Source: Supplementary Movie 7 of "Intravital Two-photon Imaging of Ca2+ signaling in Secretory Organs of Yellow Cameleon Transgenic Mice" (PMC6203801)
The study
The authors use transgenic mice expressing the FRET calcium sensor Yellow Cameleon 3.60 (CAG promoter, Cre-activated) to follow intracellular calcium in pancreas, salivary gland and lacrimal gland by two-photon microscopy, in isolated organs and in living animals.

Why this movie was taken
It is the salivary gland example of the intravital set. In a urethane-anaesthetised mouse the gland was exteriorised and held under a coverslip to limit breathing motion. Bethanechol, a muscarinic agonist (1 mg/kg), was injected intravenously during the recording; the injection time is not marked in the frames seen. Single panel, pseudo-coloured by YFP/CFP ratio (colour bar 0.55 dark blue to 0.85 dark red; a higher ratio means higher calcium). Cell types are not labelled. 4x objective, 830 nm excitation, about 1 frame per second for 8 min, depths to 50 µm. The printed clock runs from about 1 min 27 s to 7 min 58 s in the usable frames. No scale bar.

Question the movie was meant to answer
Does the calcium signal in the salivary gland of a living mouse change after bethanechol injection, and if so when, where and for how long?

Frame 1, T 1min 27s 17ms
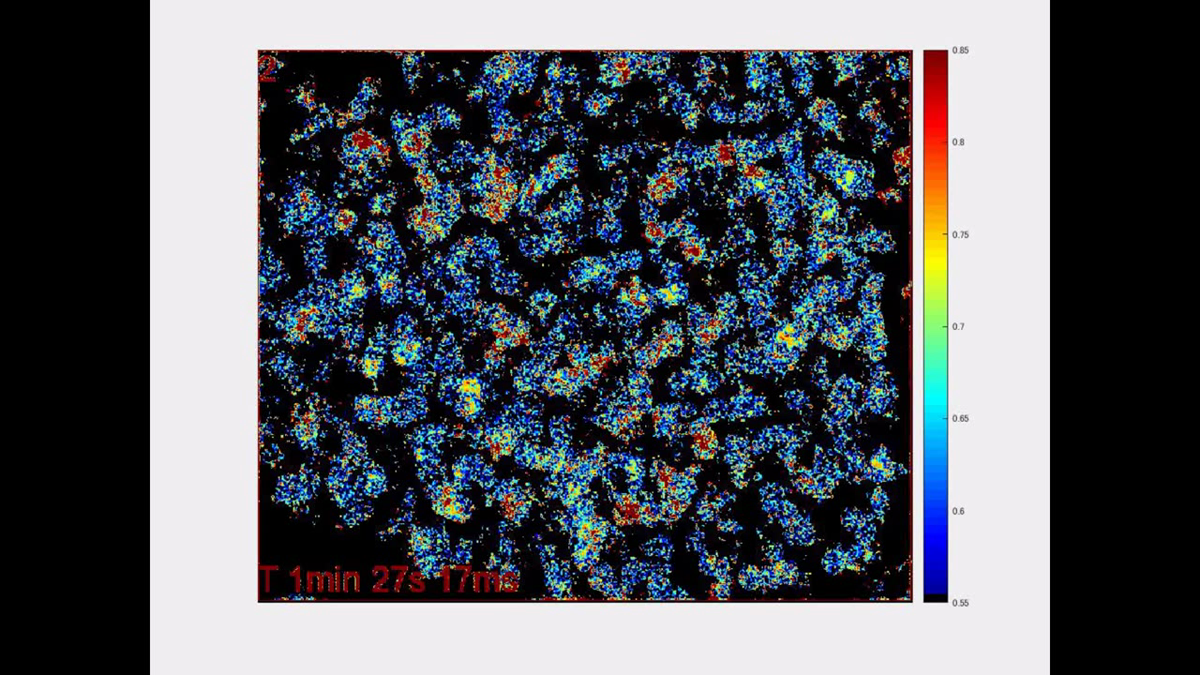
The salivary gland makes saliva in acini, clusters of secretory cells around tiny lumens that drain into ducts, with capillaries and nerves in the connective tissue between. In work on other preparations, parasympathetic acetylcholine acts on muscarinic receptors, mainly M3, and Gq and phospholipase C generate IP3, which releases calcium from the endoplasmic reticulum. Calcium then opens apical chloride and basolateral potassium channels, driving salt and water into the lumen, while store-operated entry sustains the signal. Bethanechol mimics acetylcholine but resists cholinesterase, so an intravenous dose should reach many acini through the blood. Yellow Cameleon reports the result: calcium-bound calmodulin folds onto M13, raising FRET and the YFP/CFP ratio.

At 1 min 27 s most of the tissue sits low, at ratios near 0.58–0.68, in rounded and branching clumps that are probably acini, perhaps with some ducts. Calcium therefore looks low across most of the gland, but not uniformly: scattered small patches, some about the size of a cell or a few cells, reach 0.75 to above 0.8. These may be spontaneously active cells or a cell type with a higher resting ratio; pixel noise or autofluorescence could also contribute. No gland-wide response is evident, but with the injection unmarked, this is only a provisional baseline.

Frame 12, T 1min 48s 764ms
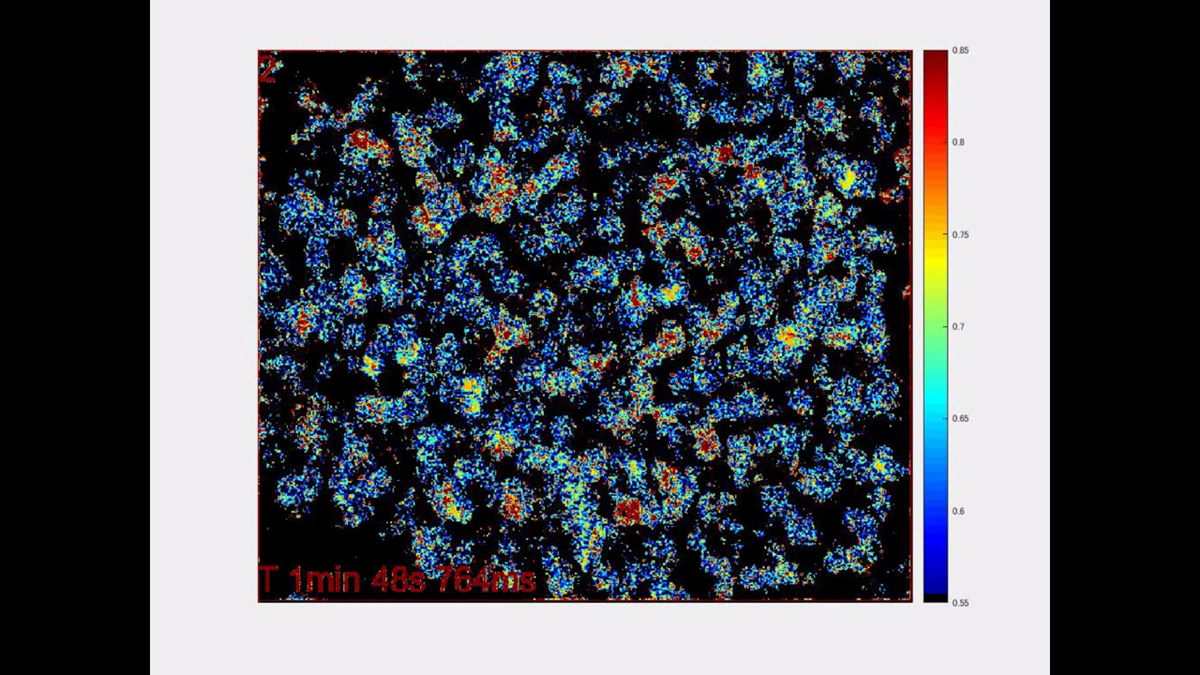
The gland is still at rest: most of the tissue keeps a low ratio at 1 min 48 s, and no coordinated calcium rise has spread through the presumed acini. Either bethanechol has not yet reached the tissue, or it has not yet triggered a response large enough to detect here.

Most of the high-ratio patches stay in the same places for about 22 s, which weakens the earlier suggestion of pixel noise as their main cause. It also makes brief, one-off calcium spikes less likely, since those would probably appear and fade at changing sites. A lasting difference fits better: cells with higher resting calcium, or autofluorescent material that skews the ratio without reporting calcium. Repeated oscillations in the same cells remain possible, because the views here are about 10 s apart. A few patches weaken or strengthen, but without a shared direction, so slight tissue movement through the focal plane could explain them.

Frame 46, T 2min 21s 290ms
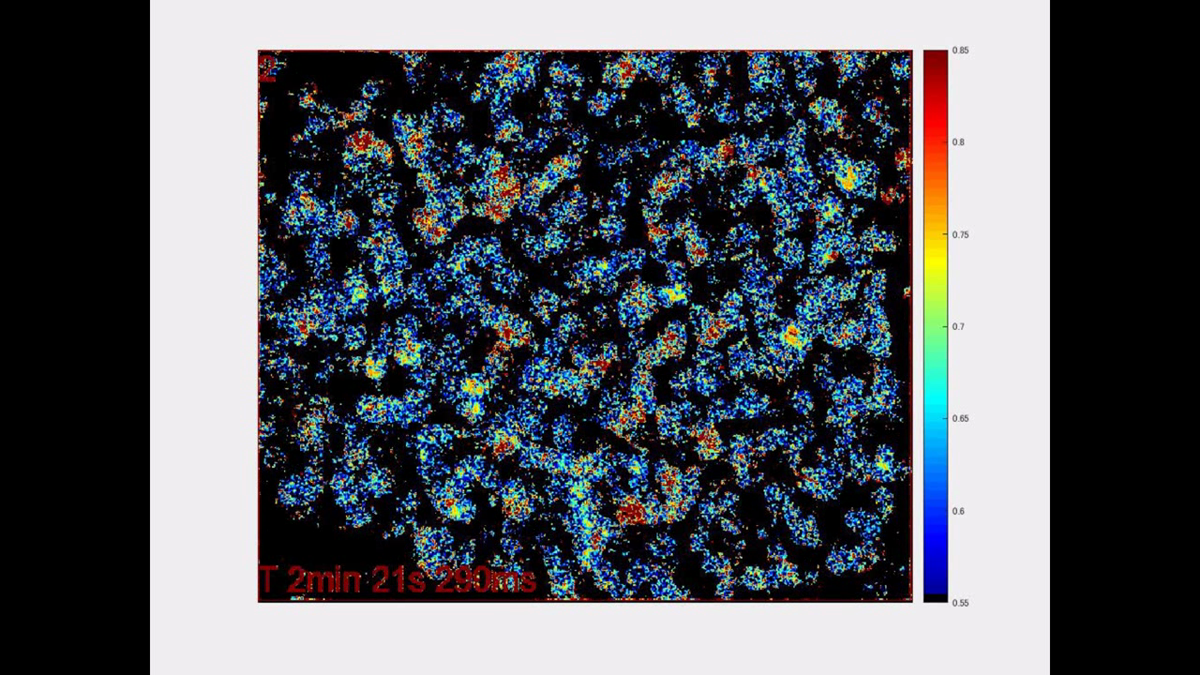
The gland remains at rest through 2 min 21 s: the presumed acini hold the same low ratios, and no calcium rise spreads within or between them. The muscarinic pathway is therefore not yet driving a detectable response, though this cannot show whether bethanechol has been injected.

The high-ratio patches have now kept their places for about 54 s, and the low tissue beside them stays low. This weakens the idea of repeated oscillations, because oscillating cells should sometimes be caught in their low phase in views about 11 s apart. Patches near the centre look weaker or stronger from view to view, but only by about 0.02 in ratio, which is the ordinary scatter of such small areas, so no calcium event in single cells is needed to explain it. The gland drifts very slowly while its cluster pattern stays almost the same. The patches probably mark a fixed property of those cells, such as higher resting calcium or autofluorescence. Together these views give a steady reference for judging any later response.

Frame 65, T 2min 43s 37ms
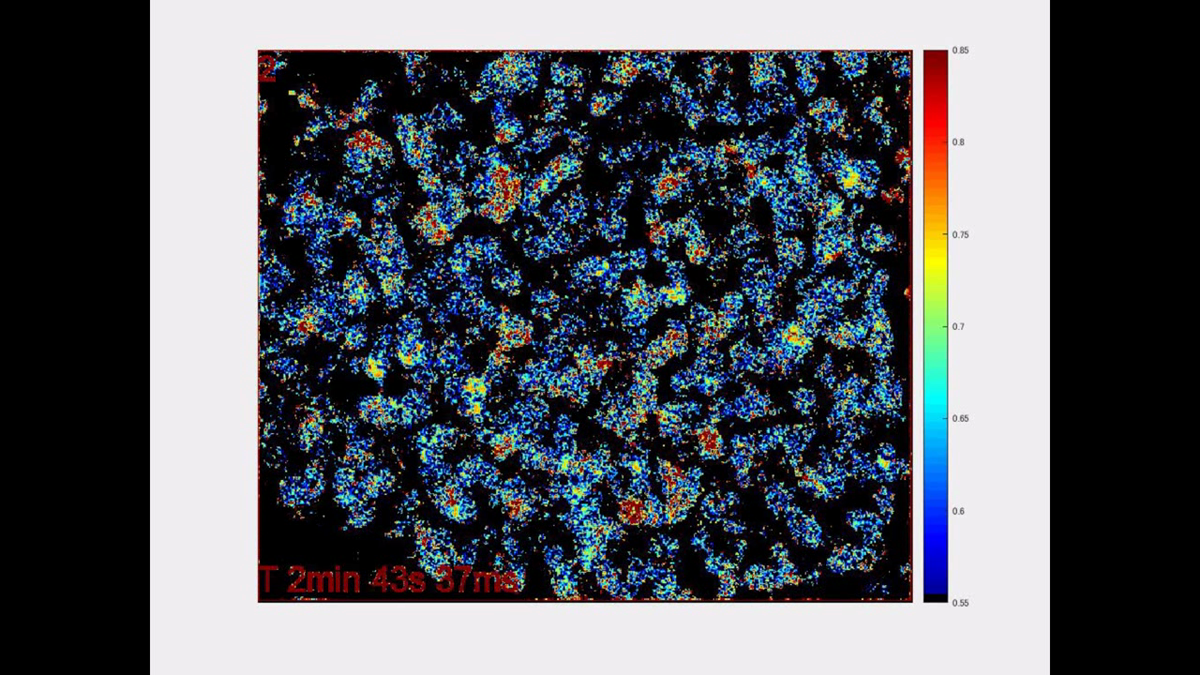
The gland stays at rest through 2 min 43 s. The presumed acini keep their low ratios, and no calcium rise recruits neighbouring cells or clusters, so there is still no detectable muscarinic response. Single patches look a little stronger or weaker, but these changes do not carry over from one view to the next and are not shared between patches, as measurement noise in small areas would give. The cluster pattern itself hardly changes, so there is no sign that the tissue has moved to another depth.

The high-ratio patches have now lasted about 76 s and seem to be of two sorts. Some are compact and fairly even, near 0.70–0.75. An even ratio suggests plenty of photons, so these may be strongly fluorescent cells or autofluorescent material, perhaps in stromal cells, though nothing here identifies them. Others are speckled and reach the 0.85 ceiling, where a further calcium rise would be hidden. The low-ratio acini are therefore the better place to look for a bethanechol response.

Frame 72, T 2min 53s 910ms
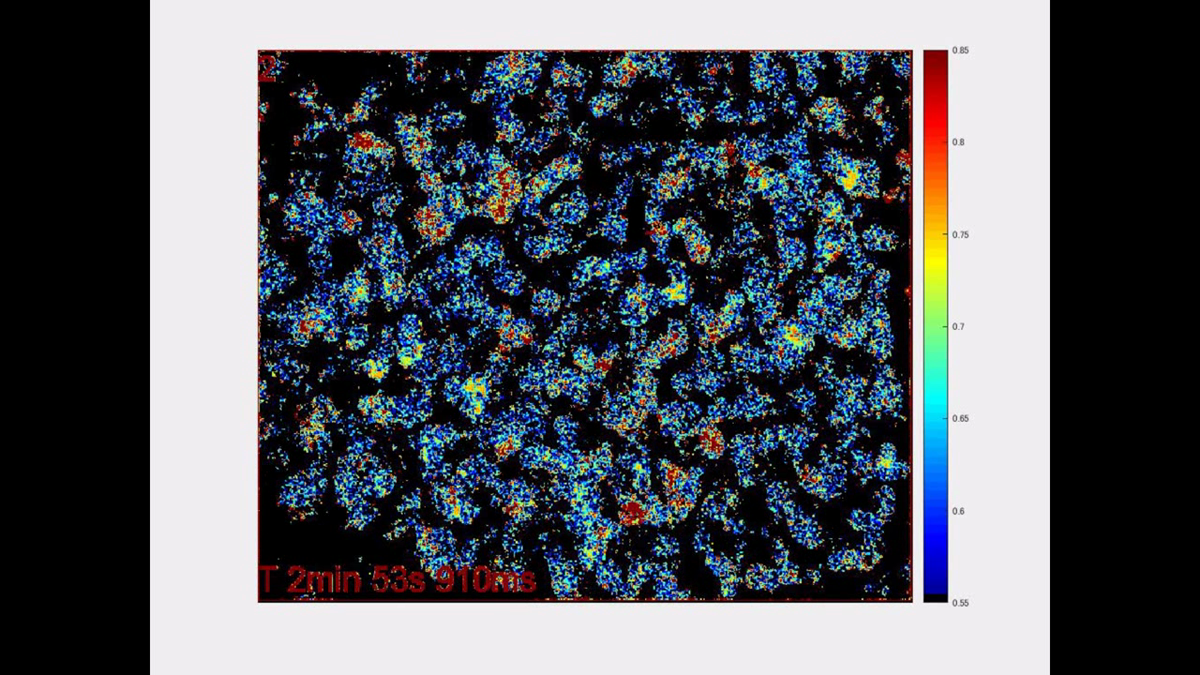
The gland is still at rest at 2 min 53 s: the presumed acini keep ratios near 0.58–0.68, and no calcium rise spreads within a cluster or across the field. If bethanechol is already in the blood, it has not yet released enough calcium to detect at this scale.

The clusters and the gaps between them, where connective tissue and vessels probably run, keep the same extent as before, so the acini are neither swelling nor shrinking measurably and the tissue has not changed depth. The speckled high-ratio patches flicker without a common direction in this step. Over the recording so far, however, the area above a ratio of 0.70 has slipped by about 6%. A fall this small could be calcium settling slowly in resting cells or gradual bleaching of the sensor, and it is opposite to what a muscarinic agonist should cause.

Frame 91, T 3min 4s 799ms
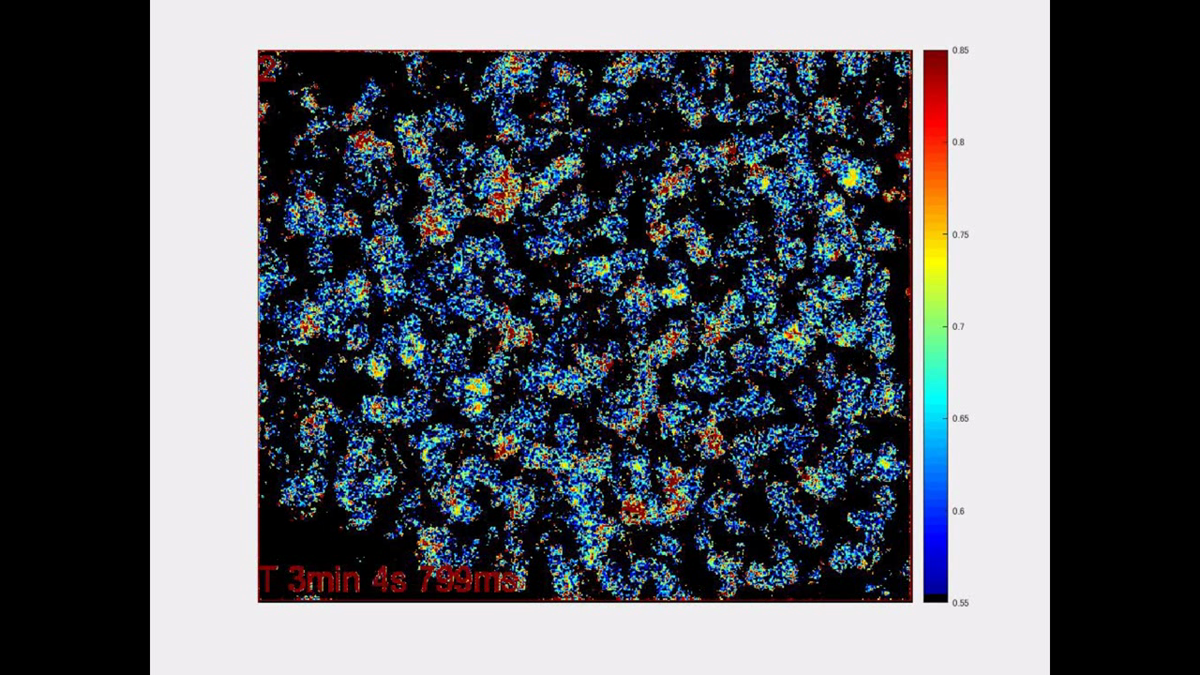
The gland is still at rest at 3 min 4 s, now after about 98 s of observation. The presumed acini keep the same low ratios, and no rise recruits cells within a cluster or passes between clusters. In isolated acini, a strong muscarinic stimulus usually raises calcium within seconds, and blood circulates through a mouse in several seconds. Bethanechol has therefore probably not been injected yet, or has only just been, though a weak or slow response could be missed in this noisy ratio.

The slow slip continues: the area above a ratio of 0.70 is now about 9% smaller than at the start, a change spread over the gland rather than confined to a few cells. Resting calcium settling after the surgery, or bleaching that lowers the YFP/CFP ratio, could both produce it. Individual speckled patches strengthen or fade only within their usual scatter, and neighbouring acini do not follow. The even patches persist, which again fits a fixed property of those cells.

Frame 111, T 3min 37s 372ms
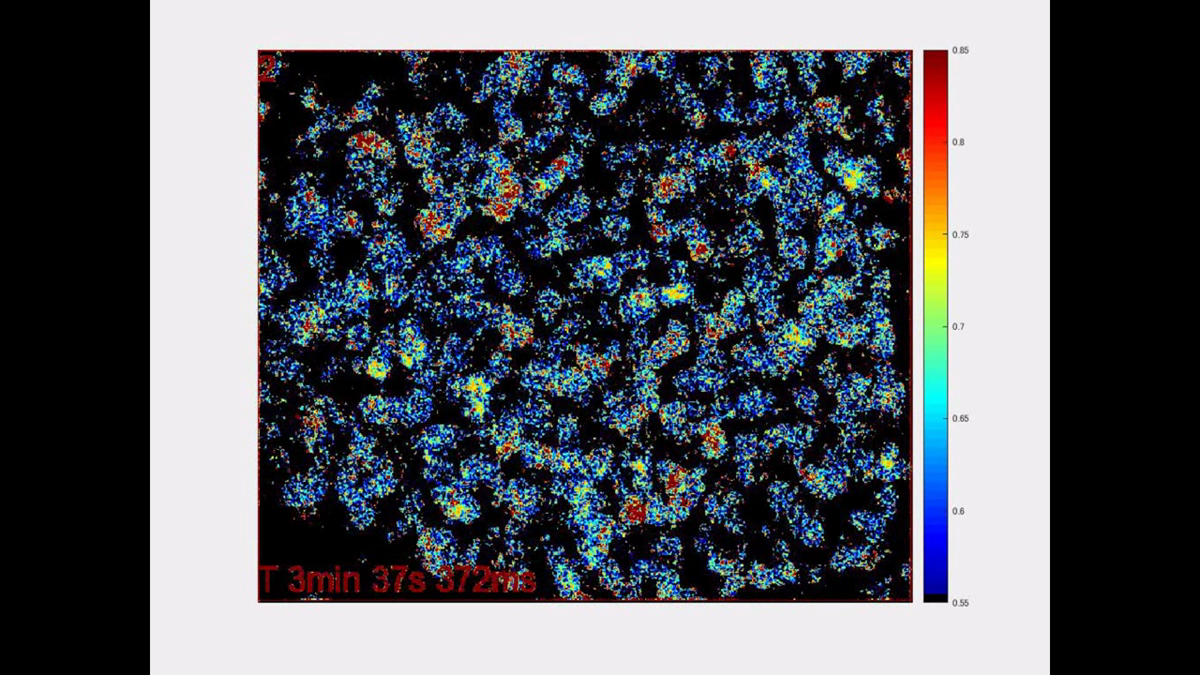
The gland is still at rest at 3 min 37 s, about 130 s into the observation. Most presumed acini stay near 0.58–0.68, with no sustained rise spreading through a cluster or across the field, and the share of tissue at high ratio has not increased.

This quiet fits other in vivo work in mice, where submandibular acinar cells were quiescent until their nerves were stimulated (PMC8352588). In that work, moderate stimulation raised calcium mainly near the apical membrane, beside the lumen. A signal that local could be missed here, so the frames exclude a strong gland-wide response better than a weak one.

The saturated patch at lower centre persists, and the even patches keep their places. Such stability over half a minute again suggests a fixed property of those cells.

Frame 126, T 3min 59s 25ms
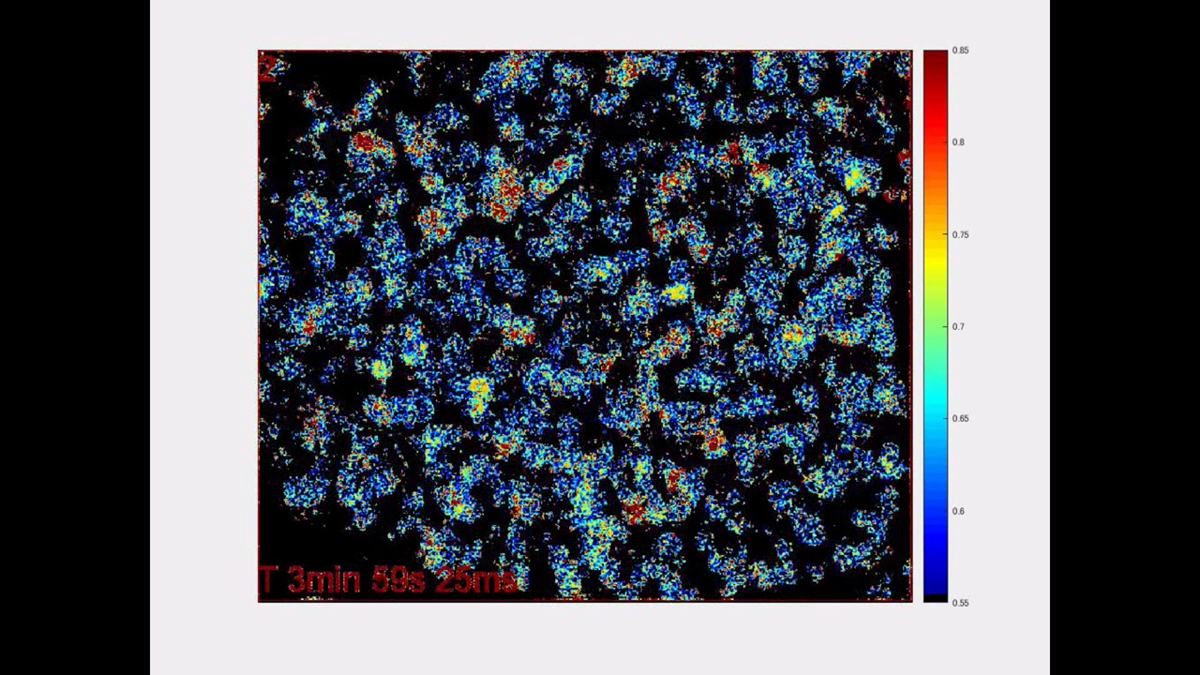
The gland stays at rest through 3 min 59 s, about 152 s into the observation. Most presumed acini remain near 0.58–0.68, and nothing spreads from cell to cell or from cluster to cluster. Muscarinic drive, if present, is still too weak or too local to detect.

The two even patches left of centre hold their ratios. The smaller touches about 0.73 at 3 min 48 s and is back near 0.70 in the next view, and the larger moves between 0.69 and 0.73. Both excursions are within the scatter these patches have shown since the start, so they are not evidence of calcium spikes in those cells. What does change is slow and shared: the area above a ratio of 0.70 is now about 17% smaller than at the beginning. Settling of resting calcium or bleaching of the sensor would explain a steady decline of this kind; an arriving agonist would not.

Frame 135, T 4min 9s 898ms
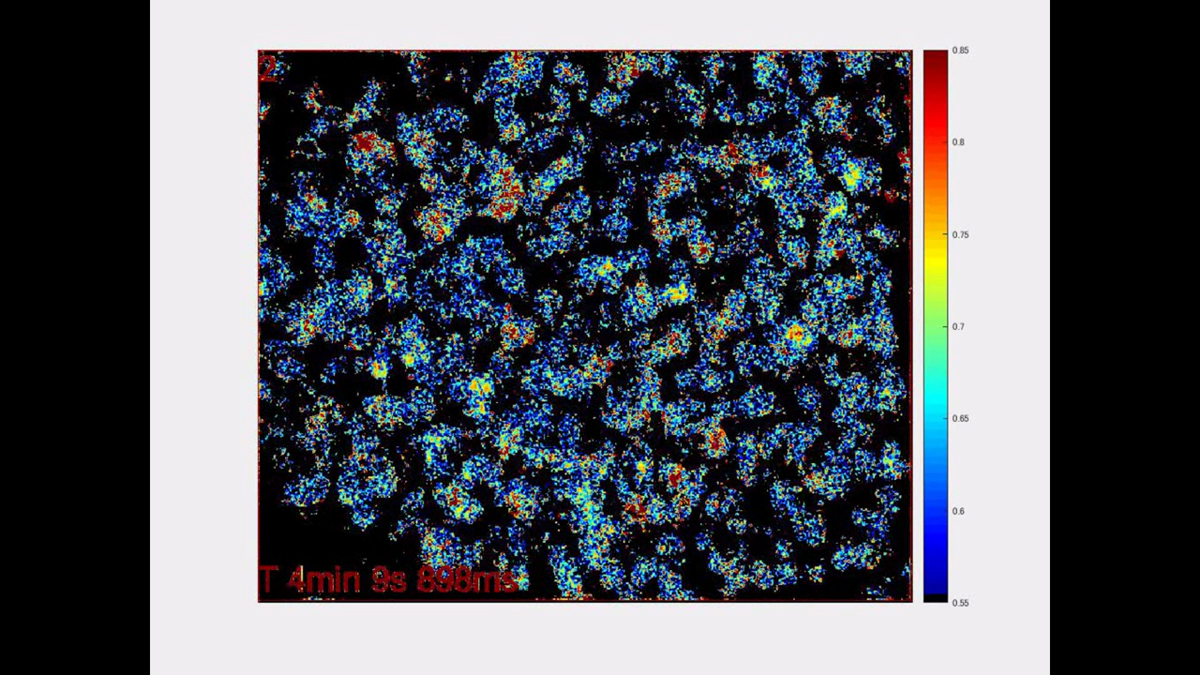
The gland is still at rest at 4 min 10 s, about 163 s into the observation. Most presumed acini stay near 0.58–0.68, and no calcium rise spreads through a cluster or between clusters, so there is still no detectable muscarinic response. These views are about 11 s apart, so a single brief spike between them could be missed. A sustained response, in which store release is followed by calcium entry, should still show.

The two even patches left of centre stay near 0.70, and the speckled patches change in no common direction. The cluster pattern is the same as in the previous view, so neither movement nor calcium signalling in single cells is needed to explain this flicker. Cells that hold their ratio for more than two and a half minutes are unlikely to be generating slow, large oscillations, though fast ones could be averaged away.

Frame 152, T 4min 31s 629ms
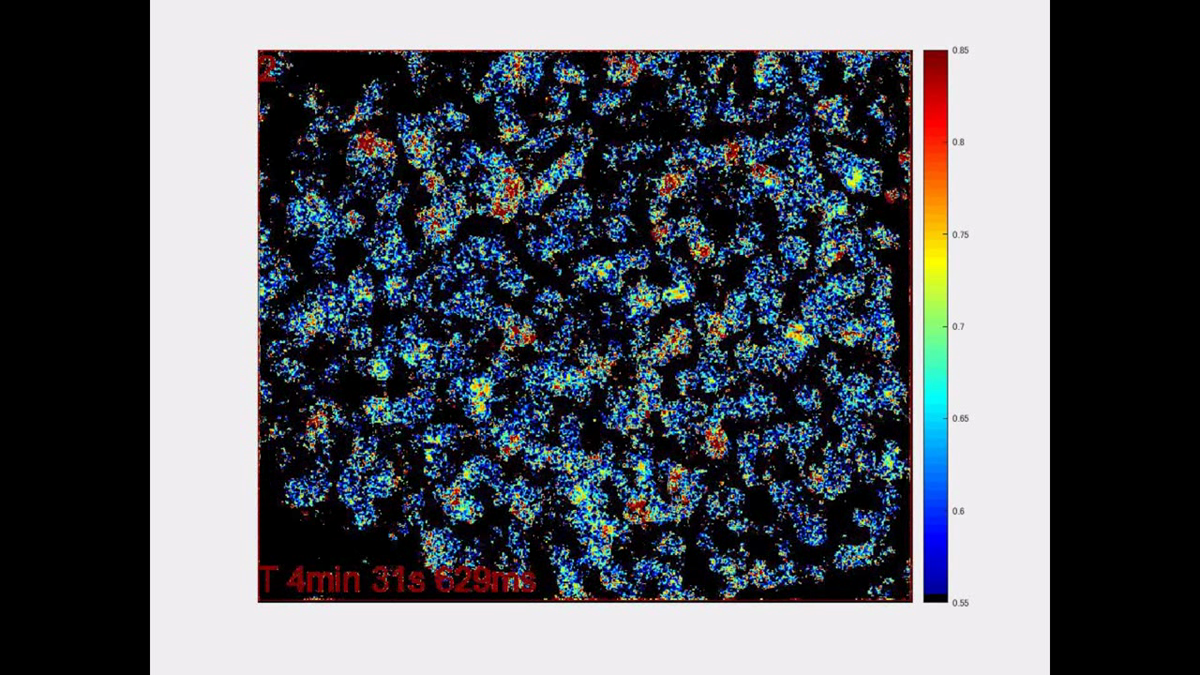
The gland stays at rest through 4 min 31 s, about 185 s into the observation. Most presumed acini still hold ratios near 0.58–0.68, and no calcium rise recruits the cells of a cluster or passes to its neighbours. A sustained, gland-wide muscarinic response has therefore not begun, whether because bethanechol has not arrived or because its effect is too weak or local to detect here.

The two even patches left of centre diverge: the larger stays near 0.72, while the smaller dips to about 0.67, its lowest value so far. A drug reaching both cells through the blood would more likely push them the same way, so this argues against their being early responders. Across the gland, the slow decline goes on: the area above a ratio of 0.70 is about 20% smaller than at the start. Most regions share it, so a common cause such as bleaching or slowly settling calcium fits better than events in single cells. Any response will have to be judged against this falling baseline.

